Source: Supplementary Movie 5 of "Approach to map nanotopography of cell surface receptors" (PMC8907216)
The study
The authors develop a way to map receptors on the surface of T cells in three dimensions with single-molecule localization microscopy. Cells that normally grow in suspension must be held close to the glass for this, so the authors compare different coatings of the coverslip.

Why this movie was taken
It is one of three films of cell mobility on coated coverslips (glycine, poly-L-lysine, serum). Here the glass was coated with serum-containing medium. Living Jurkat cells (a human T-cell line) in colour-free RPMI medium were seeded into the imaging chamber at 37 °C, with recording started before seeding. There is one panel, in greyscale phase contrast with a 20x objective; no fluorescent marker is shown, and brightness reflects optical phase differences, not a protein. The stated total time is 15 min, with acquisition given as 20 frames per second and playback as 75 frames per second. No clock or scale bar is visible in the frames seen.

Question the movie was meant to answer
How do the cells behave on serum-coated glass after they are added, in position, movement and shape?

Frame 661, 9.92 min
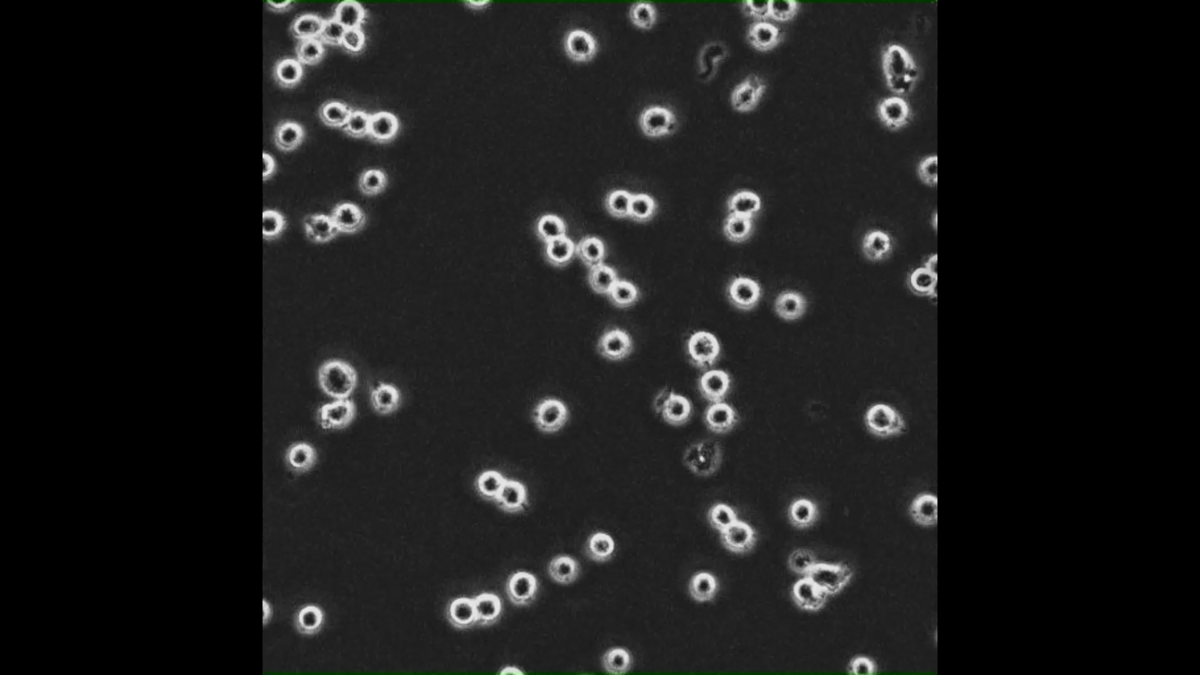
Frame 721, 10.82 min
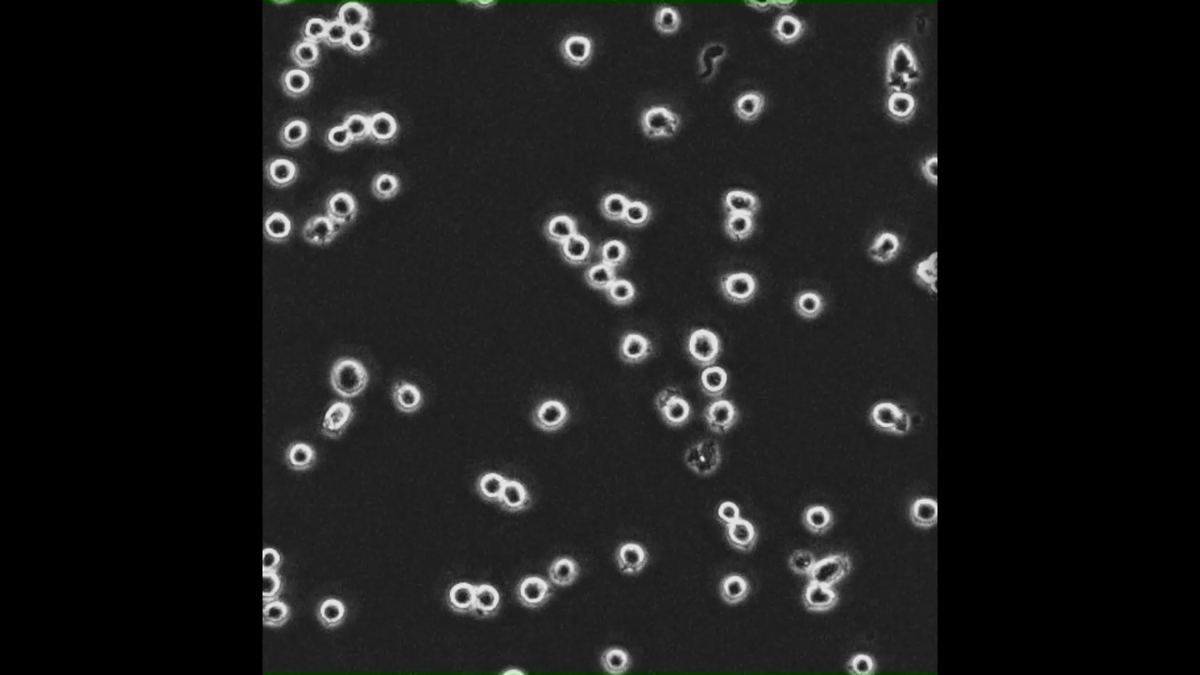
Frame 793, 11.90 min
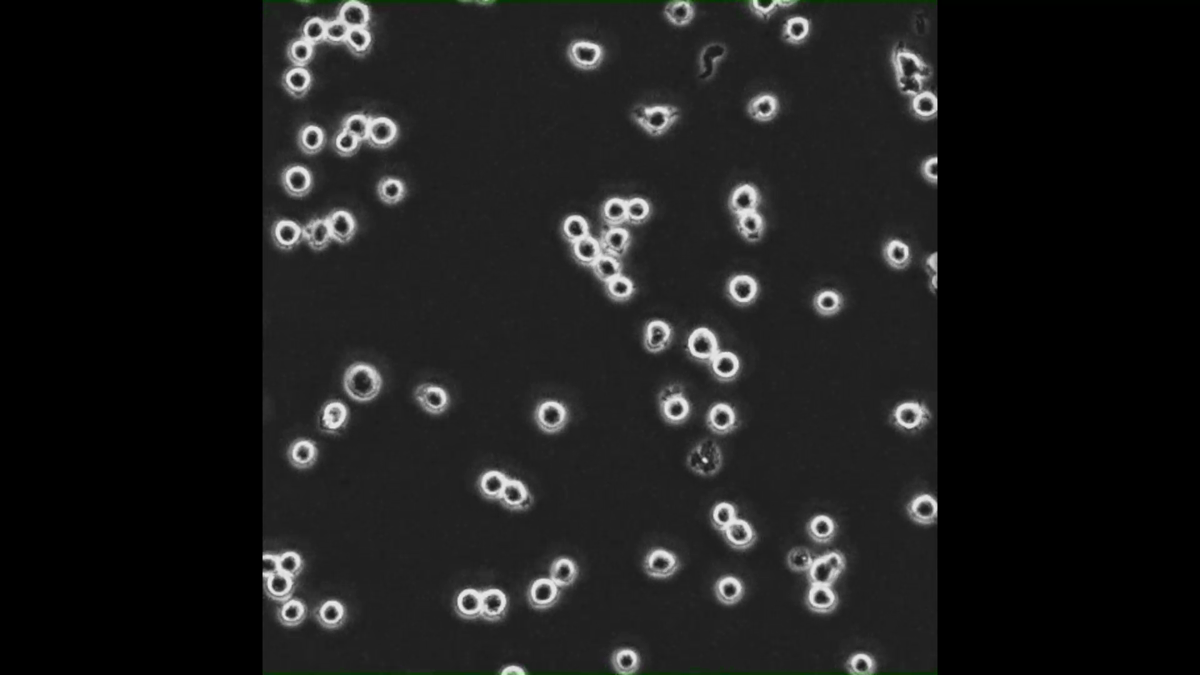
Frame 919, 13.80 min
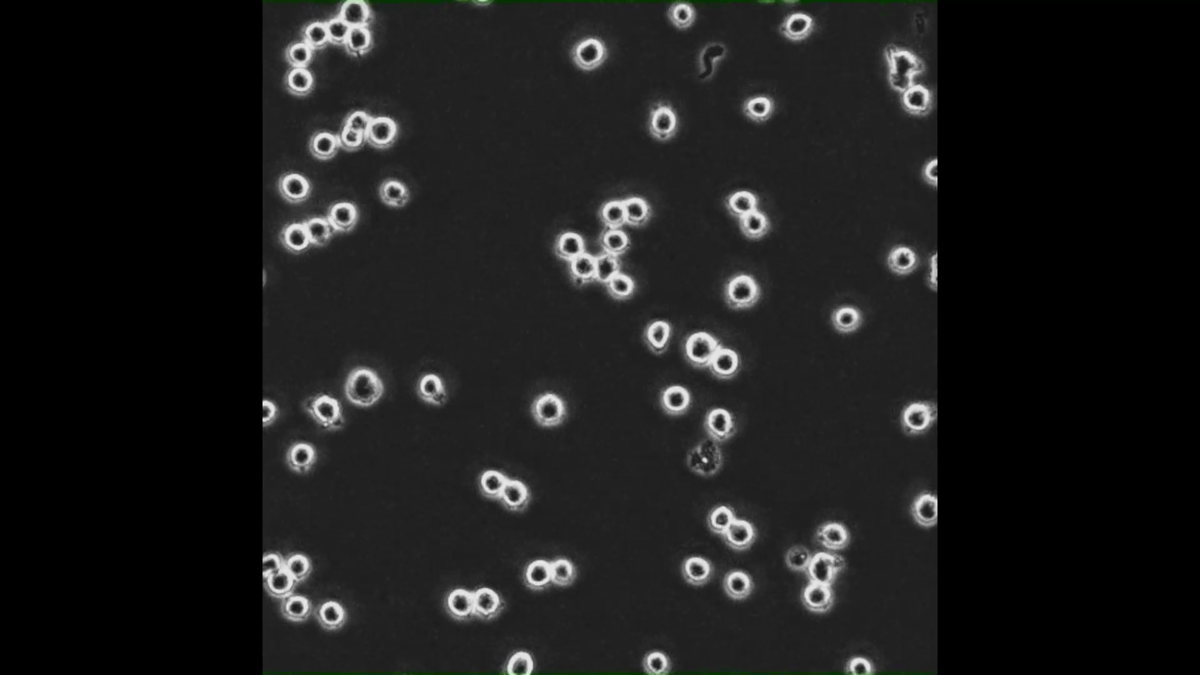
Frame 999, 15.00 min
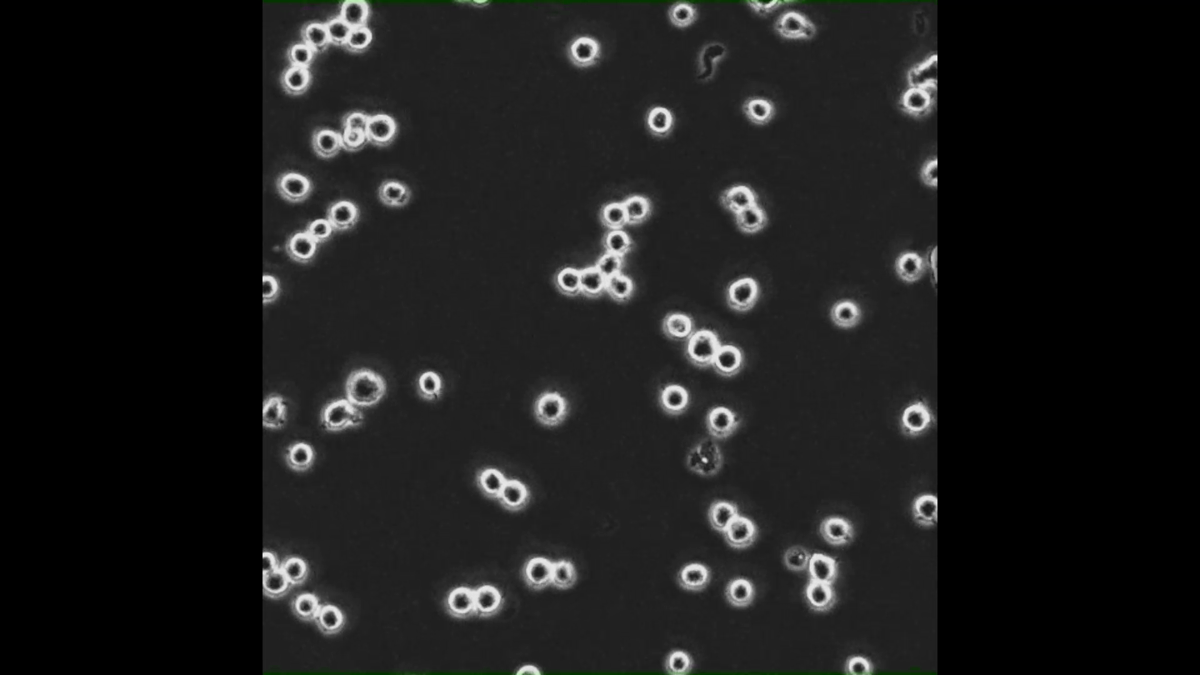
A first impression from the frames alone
A polarised cell moves about one diameter, blunt end first, across the old drift after the population has gone quiet. At 13.71-13.80 min this cell is a teardrop with its narrow end pointing down-left. By 14.56 min it has moved roughly one cell diameter up and to the right, rounded, and docked on a neighbour that did not move. Earlier loose cells drifted down and right, so the upward part of the move is across the flow. Over the same minutes a nearby chain arm swings downward, so no single local current explains both. The cell had paused from about 11.9 to 13.8 min, and before that (10.8-11.9 min) it also moved up-right. A blunt front with a trailing point, pauses and a directed step resemble amoeboid T-cell crawling with a uropod. That reading is inference. If correct, this is the best candidate for active motility on serum in a film otherwise dominated by drift.

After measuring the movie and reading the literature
One T cell shifts after pausing on serum
Late in the film one paused T cell moved about one cell width, mostly along a weak remaining current and partly across it, but it lost its pointed tail early in the move, so crawling is possible but not shown.

Jurkat cells settling on serum-coated glass are first swept along together, to the lower right and then nearly horizontally; the population drift fades by about frame 776. The cause of any later single-cell step cannot be settled here: the film has no flow-free control, inhibitor or view of the contact.

The step itself is real. One cell, after a pause with no net shift, moved 25 px, about its diameter, between frames 913 and 975, more than any of 61 other tracked cells. Fixed debris stayed still and the cell's edges advanced. Late in the films 0 of 55 cells on glycine and 0 of 86 on PLL moved even 15 px in a comparable time, but those surfaces hold cells down and do not tell crawling from rolling.

Several measurements go against the crawling reading. The move is mostly downstream: 21 px right and 12 px up. The current had not vanished: two faint particles elsewhere still moved right and slightly down, faster than the cell, and a distant loose cell moved 17 px right. The pointed end trailed only before frame 931 (cosine -0.53, 8 frames). Afterwards, while most of the displacement happened, the cell was rounded and the relation vanished (-0.06, 22 frames, most touching the neighbour's halo). During the pause the teardrop did not predict motion (-0.10), and in the earlier up-right move all moving frames gave +0.34. From frame 401, 0 of 53 isolated cells moved more than 12 px upstream, and 4 of 53 made an up-step of this kind, so the target is not unique in the film.

Some measurements favour the cell's own activity. The upward part opposes the tracers and begins about a diameter from the neighbour. In the few elongated moving frames the point did trail, in both episodes (-0.82, 5 frames before 931; -0.49, 9 frames in the first move), while only 2 of 28 comparison cells averaged below -0.4. Among 26 late isolated cells, four moved more than 15 px and only this one went up.

My choice is release, rounding and rolling in the residual current with some active shape change, about 60%; uropod-led crawling is about 25%. Release is inferred.

The source says cells crawl on untreated surfaces, and the review reply says they roll on serum; neither plots this cell. Random movement of unstimulated Jurkat cells on fibronectin is published. What remains is one cell with two episodes. Sealed flow-free serum-coated chambers with tracer beads and a myosin or actin inhibitor would decide it.

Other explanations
1. Active amoeboid crawling with a uropod, about 25%. For: upward component; early trailing point; repeat at 721-793; small dark protrusions on its right side at 811-877. Against: over all moving frames of the first move the cosine is +0.34 (37 frames), in the pause -0.10, and after 931 -0.06; most of the displacement is downstream; 0 of 53 isolated cells went upstream. Among 28 comparison cells the mean cosine was +0.11, 2 of 28 below -0.4, so a trailing point is uncommon here, which makes the target's early frames stand out but gives no population support.

2. Pull or guidance by the neighbour, about 10%. For: protrusions on its right side, toward the neighbour, and the final contact. Against: the first part of the move is up-right, not down-right toward it; no tether is resolved.

3. Local eddy or deflection around the large cell, about 5%. For: cell 11 also moved up-right (+11.8, -13.5) at 721-793. Against: it was pivoting on a partner, and it did not do so at 913-975. No tracer passed close to the target, so local flow is untested.

4. Stage drift or tracking error: excluded.

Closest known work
Nearest: PMC7231302 (opened passages). Jurkat cells move randomly on fibronectin without chemokine, more with more fibronectin, in flow-free chambers. Same: line and unstimulated movement. Differs: defined coating, no flow, population tracking. Left as new: only one cell's partly cross-current step on serum-coated glass, of unproven cause.

PMC8907216 (source, opened): says cells crawl on untreated and roll on serum-coated surfaces; no tracks seen.

PMC8058417 (opened passages): primary effector T cells with lamellipod and uropod; front or rear attachment sets upstream or downstream movement. Differs: primary cells, controlled flow, integrin ligands.

PMC10651737 (opened passages): review of upstream lymphocyte migration and neutrophil movement perpendicular to flow. Differs: ICAM-1, set shear.

PMC9189347 (opened passages): lymphoma lines with a rear uropod-like structure in microchannels. Differs: confinement, other lines.

PMC9090490 (not opened, abstract only): run-and-stop T-cell migration in 3D matrix.

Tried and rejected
Stage drift: rejected. Current wholly gone: rejected. Pure shape change: rejected. Up-steps unique to the target: rejected for the film as a whole. In windows from frame 401, 4 of 53 isolated cells (34, 83, 126, 218) made a step over 18 px in total with over 9 px upward (values); I did not check the other three by eye, and 'isolated' was judged only at window start. Late in the film only the target did so.

A check's tail test was spoiled by merges with the neighbour (its -0.45 late value is discarded) and replaced by the watershed version in a check. A check stopped with an error after four cells. The automatic faint-particle detector was mostly noise; only two streaks visible in kymographs were kept. Control films were tracked at half the frame sampling. No scale bar was seen, so no speed in micrometres; the stated 20 fps does not fit 1000 frames in 15 min. Not run: zero-flow control, inhibitors, contact imaging, all impossible with this film.

